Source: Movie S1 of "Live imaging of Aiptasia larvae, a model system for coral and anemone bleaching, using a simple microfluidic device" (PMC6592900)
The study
The authors build a single-layer microfluidic device to hold and image individual live larvae of the sea anemone Exaiptasia pallida (Aiptasia) and their algal symbionts over long periods, as a model for coral and anemone symbiosis and bleaching.

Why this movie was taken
It shows larvae in ordinary dish culture, outside the device, as background for the device design. It is a single transmitted-light view through a stereoscope, with no fluorescent marker and no stated drug treatment. Larvae are about 90–140 µm long and 75–100 µm in diameter, so they appear as small dark bodies at this magnification. The caption does not say whether these larvae carry algae, nor their age; other marks in the field are not identified. Exposure 10 ms; the clip covers 14.76 s in 83 frames (about 0.18 s apart, calculated), shown at 10 frames per second. A very small time label is at top left. The scale bar appears to read 500 µm, which fits the larval size.

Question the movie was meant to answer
How do unconfined Aiptasia larvae behave in a culture dish over several seconds?

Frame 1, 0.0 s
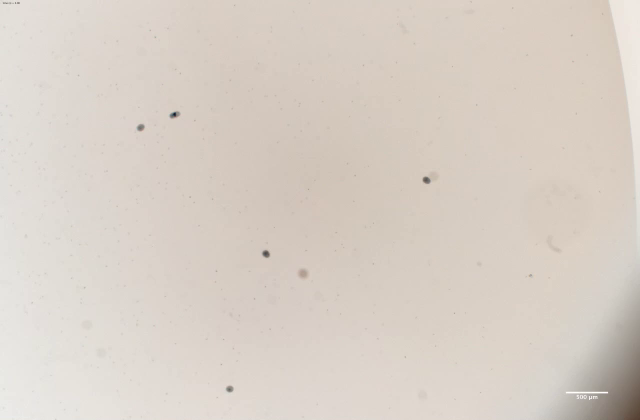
The system is a sparse group of Aiptasia planula larvae, each a hollow, two-layered swimmer about a tenth of a millimetre long. In anthozoan planulae generally, the outer ectoderm carries beating cilia that drive the body forward, usually aboral end first and often spinning about its long axis, while an apical tuft at that end is thought to be sensory. The opposite oral opening leads to a gastric cavity, where endodermal cells can engulf algae and host them inside the cell. Viscosity dominates at this size, so a larva coasts almost nowhere once its cilia stop. The movie asks how far and how steadily unconfined larvae travel, which determines how hard they are to image.

At this moment five larvae lie well apart in open water, as compact dark bodies roughly 90–130 µm long, some visibly oval. Their separation suggests no aggregation here. A paler, blurred disc of similar size near the central larva may be another larva at a different depth, though it could be debris. One frame cannot show who is swimming. Body darkness does not establish symbiosis, since tissue and yolk also block light, and the scattered specks could be free algae or particles.

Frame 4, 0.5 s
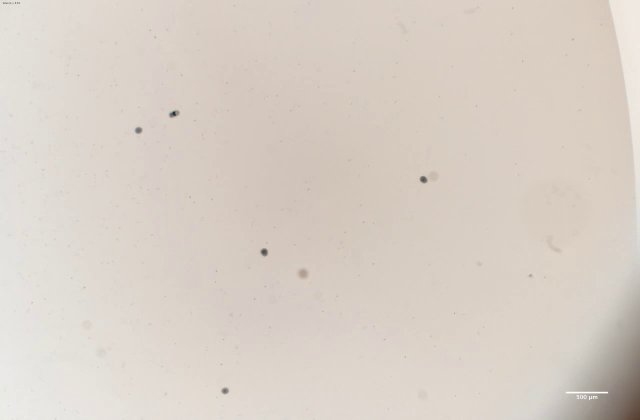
At least four of the five larvae are swimming, each at its own pace. In just over half a second the lowest larva covers about 60 µm (roughly 110 µm/s), the left-hand larva of the upper pair and the rightmost larva about 40 µm each, and the central one about 30 µm. That is around half to one body length per second, and they keep moving without an obvious pause, as expected if cilia beat continuously against viscous drag. The remaining larva, with the very dark core, barely shifts; it may be slow, stuck or moving mostly in depth.

All four head toward the same side of the dish, but a strong current is unlikely to be carrying them. Dozens of tiny specks in the same water move independently in all directions, at around 60 µm/s, while others stay put. The moving specks are probably motile microorganisms, perhaps free algae, though they are too small to identify. The larvae's unequal speeds and headings also favour self-propulsion. The central larva's long axis appears to swing slightly, probably as it turns or spins.

The pale discs stay fixed while the larvae move, which makes my earlier idea of an out-of-focus swimming larva less likely.

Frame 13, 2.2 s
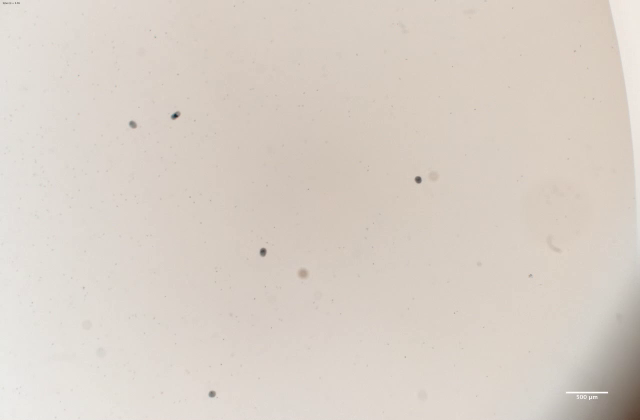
The larvae now differ more in what their swimming achieves: some travel, while others mainly reorient. The lowest keeps a steady course, covering about 155 µm (roughly 90 µm/s), and the rightmost slows to about 35 µm/s. The central larva nearly stops, though its long axis still swings, so my earlier "without an obvious pause" does not hold for it. The left larva of the upper pair lingers with a round outline, then appears oval and sets off on a new heading. Its body has probably tipped from partly end-on to side-on, so its swimming carries it across the dish rather than through depth.

The dark-cored larva pivots by perhaps 15° and creeps slightly opposite to the others, so it is not rigidly stuck and uniform flow cannot explain all the motion. Because a body this small has negligible coasting, such turning probably reflects uneven ciliary thrust around it, or contact with a surface; the cilia themselves are not resolved.

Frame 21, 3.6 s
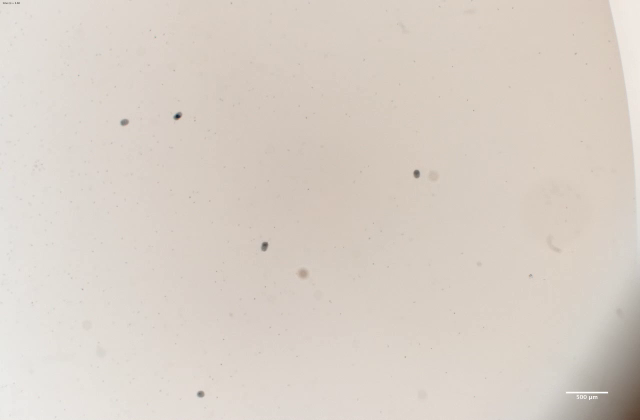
The larvae are swimming along their own long axes, so turning the body is how each one steers. The left larva of the upper pair shows this best: its axis swings smoothly through roughly 65°, a left-hand turn as viewed, while its path bends into a shallow arc, covering about 105 µm (70 µm/s). Gradual turning without a stop probably reflects cilia beating slightly harder on one side, though a helical path seen in projection could look similar.

The central larva resumes travel end-first, about 70 µm and faster in the second half, so its earlier near-stop was temporary. The rightmost larva goes from round to oval as its heading swings some 40° to the right and it speeds up to about 60 µm/s along its new long axis, probably tipping from end-on to side-on. The lowest holds its straight course near 95 µm/s, and the dark-cored larva only creeps the opposite way.

Headings have now diverged, which further weakens the case for a shared current. The leading end cannot be identified as aboral.

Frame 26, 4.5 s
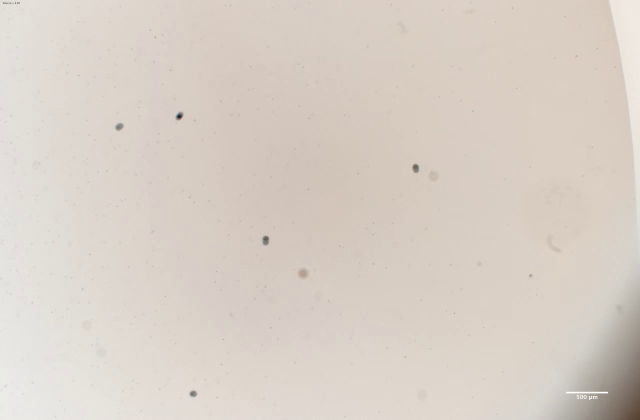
All four travelling larvae are now swimming at once, at similar speeds but on different headings, which is hard to explain by a shared current. The central larva shows the clearest recovery: after its near-stop it covers about 70 µm end-first (roughly 80 µm/s) while its tilted axis straightens by some 15°. The rightmost also quickens to about 75 µm/s, the left larva of the upper pair reaches about 90 µm/s with its arc largely straightened out, and the lowest holds near 100 µm/s. Slow phases therefore look like brief reorientations, or swimming through depth, rather than lasting stops.

In the central and rightmost larvae the darker end leads. This may reflect uneven tissue, yolk or gut contents along the body axis, or simply tilt; it identifies neither the aboral end nor algae.

The dark-cored larva pivots by roughly another 10° but advances only about 20 µm, so its ciliary thrust probably goes mainly into turning, perhaps against a surface.

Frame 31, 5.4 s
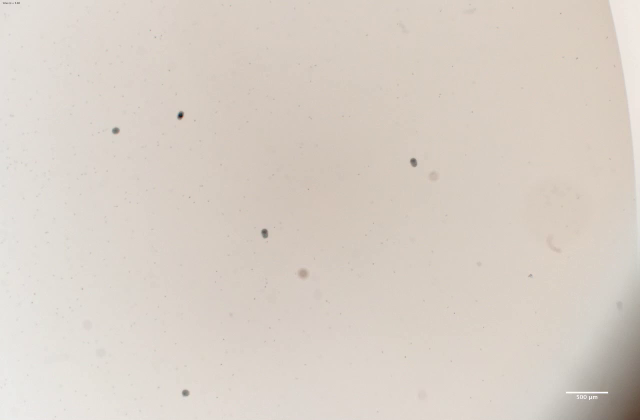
The larvae are combining steady ciliary propulsion with slow steering, and none of the four travellers stops. The rightmost covers about 75 µm (85 µm/s) and the central one about 85 µm (95 µm/s). Both lean gradually in the same rotational sense, by perhaps 10–15°, and their paths bend with them, probably through a small side-to-side imbalance in ciliary thrust. Their darker ends still lead after several body lengths, which favours a real difference in tissue or contents along the body over a passing tilt.

The lowest holds about 105 µm/s and the left larva of the upper pair about 75 µm/s, yet both outlines become rounder. They are probably tipping partly through depth as they swim. Since they keep crossing the dish, a round outline alone does not mean end-on swimming, so my earlier reading of round phases was too simple.

The dark-cored larva pivots by roughly another 15° while moving only about 10 µm, so its thrust still mostly turns it.

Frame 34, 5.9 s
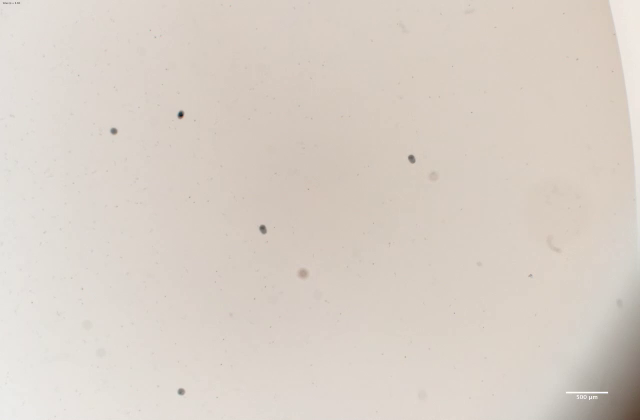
The central and rightmost larvae keep turning gradually to their left, as viewed, while swimming at full pace, which favours a sustained bias in ciliary thrust over a brief wobble. Each advances about 45–50 µm with its darker end leading (roughly 85–95 µm/s), and its axis leans further in the same sense as before, most clearly in the central larva. A shared asymmetry of ciliary beat, swimming near the same surface, or a segment of a wide helix could each produce this.

The left larva of the upper pair does something different. After curving left at 3.6–4.5 s it now swings back to its right, its heading changing by about 50° while it slows to about 40 µm/s and looks nearly round. A turn that reverses as the body rounds suggests that it is tipping, with more of its swimming going through depth. Its body is so nearly round, and moves so little, that the size of this turn is only approximate. The lowest looks just as round yet holds about 100 µm/s, so weaker thrust in the slower larva is also possible.

The dark-cored larva barely moves, and its earlier pivoting is much less evident over this short interval.

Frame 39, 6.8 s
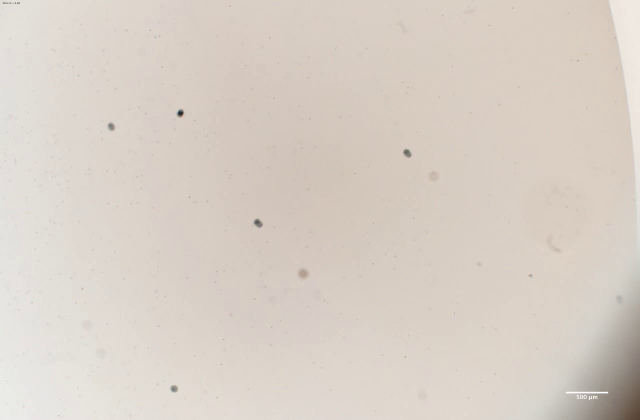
The central larva is now steering hard without losing speed, so its cilia are probably pushing persistently harder along one flank. Its axis swings another 20–25° in the same sense while it covers about 95 µm (roughly 105 µm/s), darker end still leading. If held, that turn would close a circle roughly half a millimetre across, whereas a wide helix should eventually bend it back. The rightmost larva curves the same way more gently, by perhaps 10–15°, at about 95 µm/s, so any shared bias differs in strength.

The left larva of the upper pair starts slow and round, then becomes oval and roughly doubles its pace to about 80–90 µm/s. This coupling favours tipping back from a path partly through depth over my suggestion of weaker thrust, although both could change together.

The lowest larva holds about 100 µm/s. The dark-cored larva creeps only about 15 µm, still producing little net travel.

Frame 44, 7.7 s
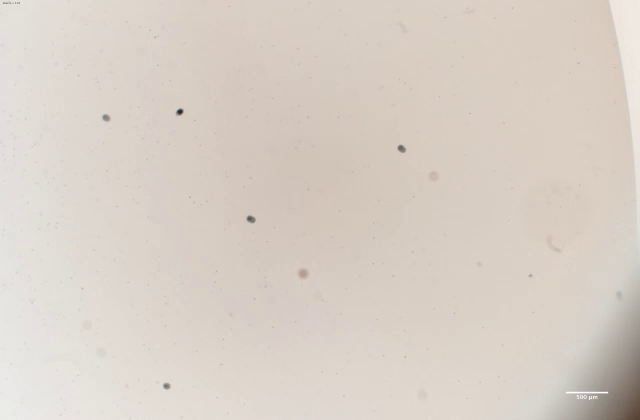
Three of the four travelling larvae are now steering in the same rotational sense, to their left as viewed, while swimming at full pace, which makes a shared cause more plausible. The left larva of the upper pair joins the central and rightmost ones, having ended its own right-hand swing of the last two seconds. Its elongated body turns perhaps 30° as it covers about 120 µm (roughly 135 µm/s), its fastest stretch yet. A built-in asymmetry of ciliary beat, perhaps revealed by swimming near the same surface, would fit. So would helical paths that happen to be in similar phases, and three larvae over a few seconds cannot settle it.

The central larva still bends the same way at about 105 µm/s, which weakens a tight helix, whose projected path should swing back. The rightmost turns more gently at about 95 µm/s, and the lowest holds about 105 µm/s. The dark-cored larva creeps only about 20 µm but pivots back by some 25°, undoing much of its earlier turn.

A faint body near the dish edge moves steadily end-first, about 45 µm in this interval. It has been visible since the opening seconds and has grown sharper and darker, so it is probably a sixth larva swimming toward the focal plane.

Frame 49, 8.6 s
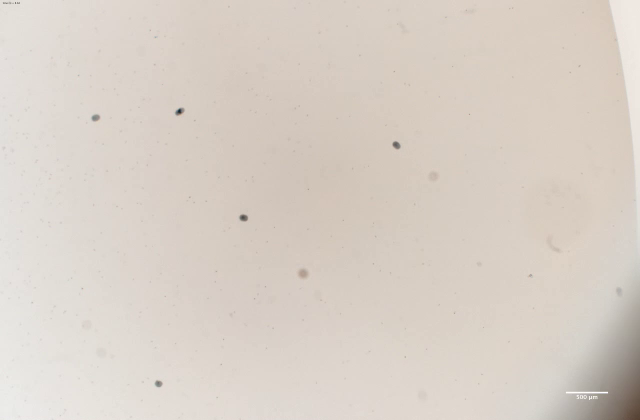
The left larva of the upper pair is now turning hardest while also swimming fastest, so steering costs it no visible speed. It covers about 125 µm (roughly 140 µm/s) as its long axis swings perhaps 50° in the same sense as before and its path bends into a shallow arc, again consistent with uneven ciliary thrust.

The shared turning bias looks weaker. The central larva runs nearly straight at about 105 µm/s with a rounder outline, and the rightmost, at about 80 µm/s, may even lean slightly back. A fixed surface-driven circle fits less well than adjustable steering or a wide helix, which I discounted too readily at 7.7 s. The lowest larva holds about 105 µm/s.

The dark-cored larva stays in place but lengthens in outline, showing paler ends around its core. It is probably tipping toward side-on, so some of its turning is through depth. The faint body near the dish edge continues another 40–50 µm, supporting a sixth larva.

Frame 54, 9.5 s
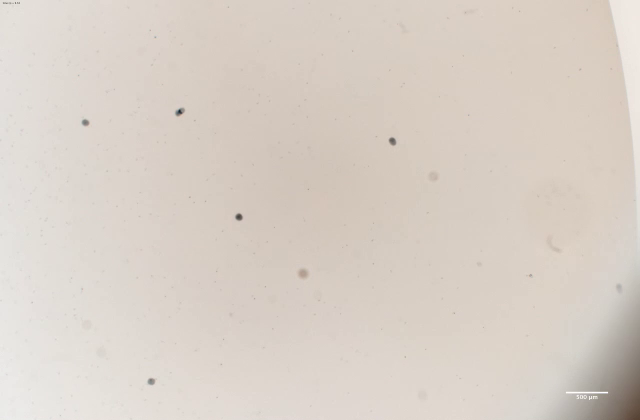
All three curving larvae are now swinging back to their right, and two of them visibly tip as they do so, with more of their swimming going through depth. The central larva's outline rounds and darkens as its travel falls to about 55 µm (roughly 60 µm/s, from about 100), and its heading starts to turn back. Coral planulae can also round up by contracting while their cilia stop (PMC13245902), but a contracting body should grow wider. This larva's length shrinks toward its width while the width barely changes, so it is probably being seen end-on. The left larva of the upper pair rounds too. It covers about 135 µm overall, but its pace falls from about 180 to nearer 100 µm/s, and its axis swings some 40° to the right, undoing much of its last turn.

Reversal together with tipping weakens surface-locked circling, which should keep one sense, and suits three-dimensional, perhaps helical, swimming. The rightmost larva's axis swings about 15° to the right at about 70 µm/s with a slightly shorter outline, and the lowest holds its course near 100 µm/s.

The dark-cored larva stays put, with paler tissue clearer on both sides of its core, probably as it slowly rolls or tips. The faint body near the edge advances another 40 µm or so.

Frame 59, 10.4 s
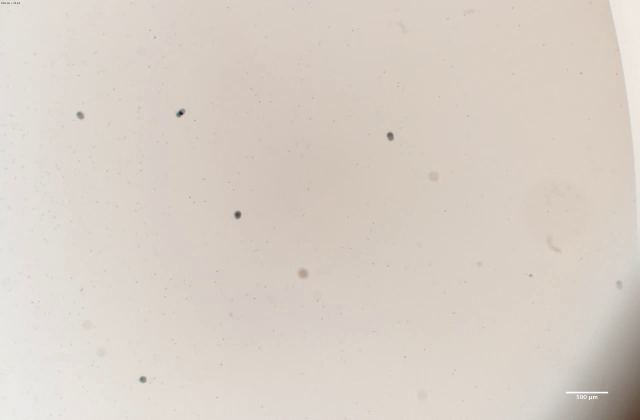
The three curving larvae continue the right-hand swing that began at 9.5 s, against the sense they shared at 7.7 s. The left larva of the upper pair bends its path by a further 50–60°, and its body changes from nearly round to a clear oval lying along the new heading. Over about 105 µm its pace picks up from about 100 to about 140 µm/s. This larva rounded, slowed and swung right in just this way around 5.9 s. The repeat fits a body tipping in and out of the viewing plane, as on a helical path, better than occasional weak thrust.

The central larva stays round and dark and slows further, to about 35 µm/s, yet its heading swings right by some 70° in this short distance. It begins to lengthen only at the end, perhaps as it tips back. A sharp turn while nearly end-on is what a tilted helix would show in projection. The rightmost swings more upright, also to its right, at about 75 µm/s, and the lowest holds its course at about 115 µm/s.

The dark-cored larva stays side-on, a dark core between paler ends, and moves only about 15 µm, so its extended posture brings no forward swimming.

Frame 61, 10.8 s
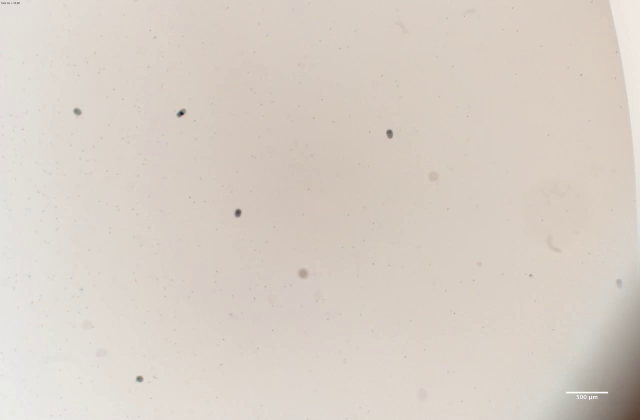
The central larva is probably tipping back toward the viewing plane, as its lengthening at the end of the last interval hinted. Its outline changes from a dark round spot to a short oval, and it moves about 23 µm (roughly 65 µm/s, up from about 35), though over so short an interval the figure is approximate. Its rapid right-hand swing is nearly over, its path now running close to its new long axis. If it is tipping back, its travel across the dish should now recover, as happened in the left larva of the upper pair. If it stays slow while side-on, reduced ciliary thrust becomes the better explanation.

That left larva now swims about 55 µm (roughly 150 µm/s), and its long axis has begun to swing back to its left by some 15°, so its turn has changed sense once more. The rightmost keeps its darker end leading at about 80 µm/s as it becomes slightly more upright. The lowest holds course at about 110 µm/s. The dark-cored larva remains side-on and shifts under 10 µm, still without effective propulsion.

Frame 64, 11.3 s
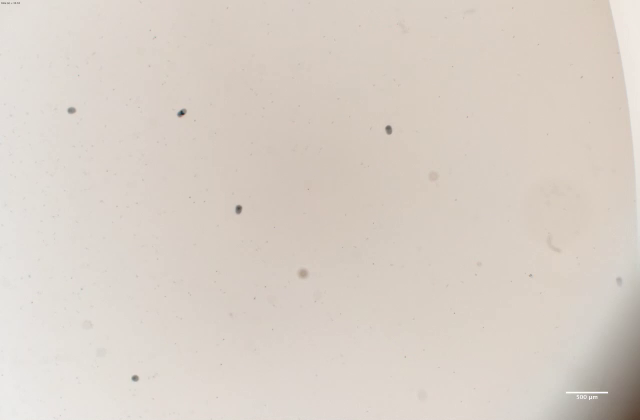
The central larva is regaining speed across the dish as it tips back toward side-on, the outcome expected at 10.8 s if its slowdown came mainly from swimming through depth. Its outline lengthens, with a paler rear showing behind the darker leading end, and it covers about 45 µm (roughly 80 µm/s, up from about 65). This makes a lasting loss of ciliary thrust less likely, although a brief dip in thrust that ended as the body tipped back would look the same.

The left larva of the upper pair steers without slowing: its long axis swings about 40° to its left over about 70 µm (roughly 130 µm/s), continuing the turn that began at 10.8 s. The central and rightmost larvae hardly turn at all, the rightmost running straight at about 90 µm/s. Their right-hand swings have ended, and there is no shared turning at this moment, so each larva appears to follow its own rhythm.

The lowest holds about 100 µm/s. The dark-cored larva shifts under 10 µm, still without effective propulsion.

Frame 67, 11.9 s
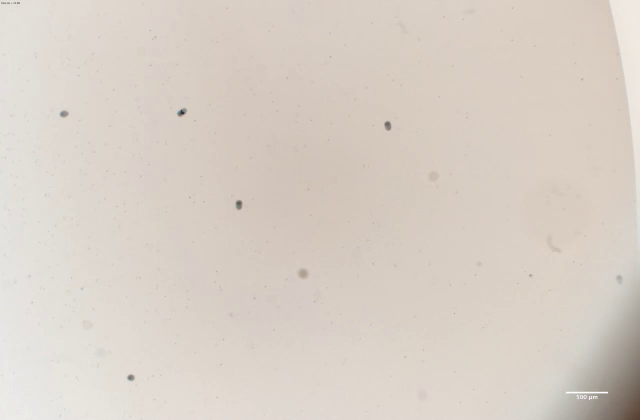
The central larva is now back at its earlier full pace, completing a slow-and-recover cycle of about three seconds. It covers about 55 µm (roughly 100 µm/s) while clearly oval, with the darker end leading and its axis nearly upright. Its speed fell as it rounded and returned as it lengthened, which fits tipping through depth and back, although matching changes in thrust cannot be excluded. Whatever caused the slowdown, it was temporary. Its heading is just starting to lean left again.

The left larva of the upper pair makes its fastest recent run, about 100 µm (roughly 185 µm/s), as its axis swings only about 10° further left, so its turn is running out. It also peaked in speed at this stage of its last left-hand turn, near 9 s. Side-on swimming reveals more of its true speed, but it is now nearly twice as fast as its side-on neighbours, so its ciliary drive probably differs too.

The rightmost and lowest larvae hold about 90–95 µm/s, and the faint sixth body advances about 25 µm. The dark-cored larva, still elongated, shifts under 10 µm, so lying side-on does not by itself bring travel.

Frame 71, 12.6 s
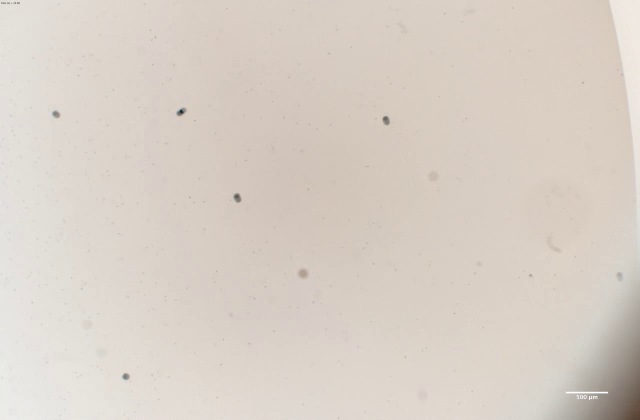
The larvae are steering in opposite rotational senses while still swimming at speed, which a common fixed bias or simple surface-driven circling does not explain. The left larva of the upper pair reverses again: its axis swings about 50° to its right and its path curves with it, over about 95 µm (roughly 130 µm/s, down from 185). It made similar right-hand swings at 5.9–6.8 and 9.5–10.4 s, so its turning now looks rhythmic. The central larva turns the other way by about 20°, covering about 85 µm (115–120 µm/s), and the rightmost leans slightly in that direction too at about 95 µm/s. Both are resuming the left-hand turn they held from about 4 to 8 s, so they alternate as well, only more slowly. Each larva is probably at its own phase and rhythm of a helical path, although independent adjustments of ciliary thrust could also alternate.

The central and rightmost larvae still lead with their darker ends. The lowest slows modestly to about 85 µm/s with a round outline, while the dark-cored larva stays elongated and shifts only about 10 µm. The faint sixth body advances another 30–35 µm.

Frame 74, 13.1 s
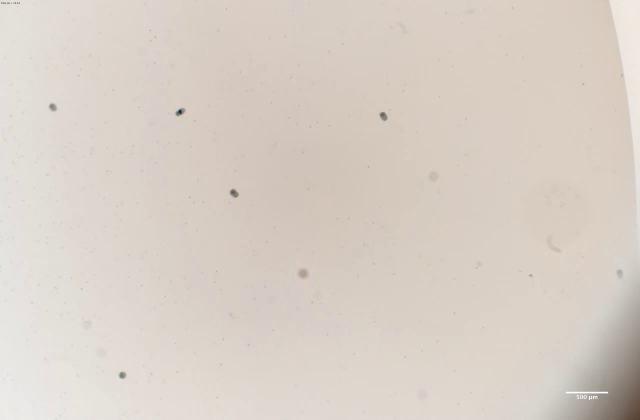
The central and rightmost larvae keep turning left, repeating the turn they made from about 4 to 8 s, so the change seen at 12.6 s is the start of a second cycle and not a brief wobble. The central larva's axis swings another 25° or so and the rightmost's about 10–15°, each with its darker end leading, at roughly 125 and 110 µm/s, among their fastest stretches. At 6.8 s I noted that a wide helix should eventually bend the central larva back. It did so at 9.5–10.8 s, while round and slow, and now the original turn has returned. That supports helical swimming over a fixed one-sided imbalance in ciliary thrust in the plane of view, though active steering could also alternate. Simulated ciliated swimmers generally follow helices when their ciliary waves run at a slant around the body (PMC8187229). Body spin cannot be seen directly here.

The left larva of the upper pair nearly straightens its path, its axis swinging only about 10° further right, as it regains about 170–175 µm/s. Turning and fast straight runs thus alternate in this larva.

The lowest, still round, holds about 80 µm/s. The dark-cored larva shifts 10 µm or so, and the faint sixth body advances about 30 µm.

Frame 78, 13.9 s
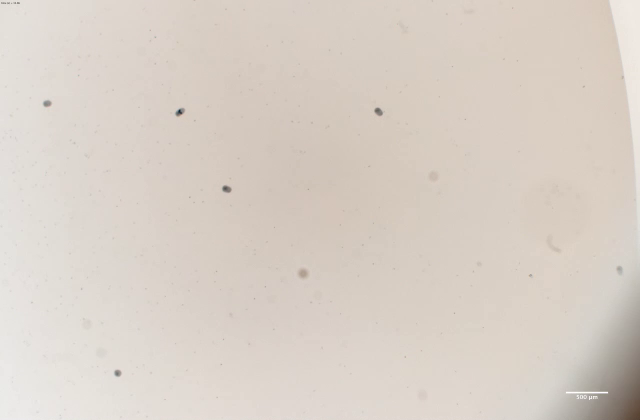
The left larva of the upper pair swings back to its left once more, so the alternation of its turns continues. Its path bends from partly upward to past sideways and its axis swings almost 60°. It covers about 80 µm, slowing to roughly 110 µm/s from about 175, rounds briefly partway, then becomes a clear oval along its new heading. Its left-hand turns have begun near 6.8, 10.3 and 13.0 s, closer together in time but still about 350 µm apart along its course. Faster cycling over an unchanged distance is what a helix of fixed shape would give if stronger ciliary drive sped up both its swimming and its rotation.

The central larva keeps turning left, by about 25° over some 100 µm (roughly 140 µm/s, its fastest yet). The rightmost swings perhaps 15° at about 110 µm/s. Both still lead with their darker ends. All three turn the same way again for the moment, but the left larva arrives by a much quicker rhythm, so this need not mean a shared cue. The lowest larva swims almost straight at about 85 µm/s.

The dark-cored larva still makes almost no headway, and the sixth body advances about 40 µm.

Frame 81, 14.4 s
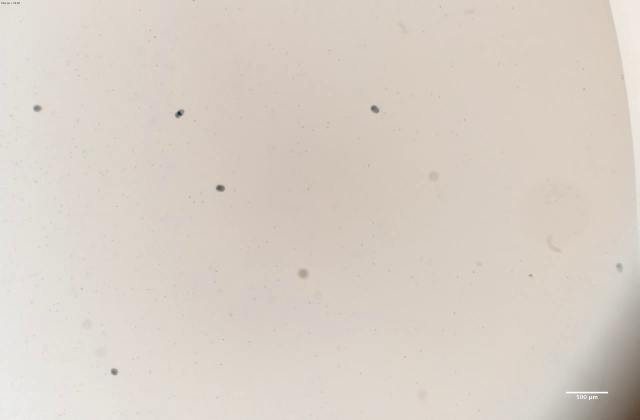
The left larva of the upper pair is now making the fastest run of the movie as it completes its left-hand turn. It covers about 130 µm (roughly 240 µm/s, about twice its previous pace), easing at the end, as its path runs just past sideways toward the lower larvae and stops curving. Its earlier fast runs, near 8.9 and 11.9 s at about 180 µm/s, came at this same stage, when a helical path would lie flattest in the viewing plane. Projection therefore probably explains when the burst comes. Its greater height, in a larva whose whole cycle has been quickening, suggests that ciliary thrust rose too, although the peak itself lasts only a few tenths of a second.

The central larva advances about 75 µm (140 µm/s), darker end leading, as its axis swings another 10° in the same sense and its outline begins to shorten. The rightmost holds about 100 µm/s, the lowest about 80 µm/s, and the sixth body advances about 35 µm. The dark-cored larva creeps only about 20 µm.

Over these seconds, free larvae mostly swim continuously, with individual speeds and curving, changing headings. That is why one would soon leave a high-magnification view unless confined.

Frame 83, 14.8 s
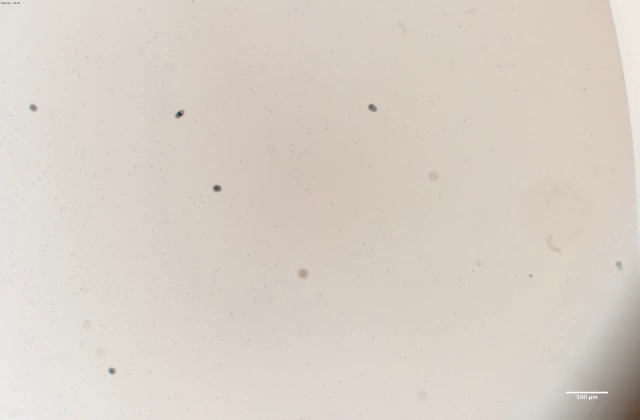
The left larva of the upper pair comes out of its burst and begins to swing right again, the next step of its alternating turns. It halves its pace, covering about 45 µm (roughly 130 µm/s, from 240), while its axis tilts nearly 40° back against its recent turn. Its two previous fast runs, near 8.9 and 11.9 s, were also followed by slowing and a right-hand swing. A continuing helical cycle therefore explains this better than a separate loss of thrust, although the interval is short.

The central larva slows to about 105 µm/s as its outline rounds and darkens at the end of its left-hand turn. The same stage came just before its slow phase at 9.5–10.8 s, so it is probably starting to tip through depth again. The rightmost keeps its darker end leading at about 90 µm/s, the lowest makes about 80 µm/s, and the sixth body advances about 25 µm. The dark-cored larva hardly moves.

The movie thus ends with free larvae swimming almost continuously but changing speed, heading and probably depth within seconds, three of them in a repeating pattern. What sets that pattern in the cilia is not resolved. Such motion would carry a larva out of both field and focus.

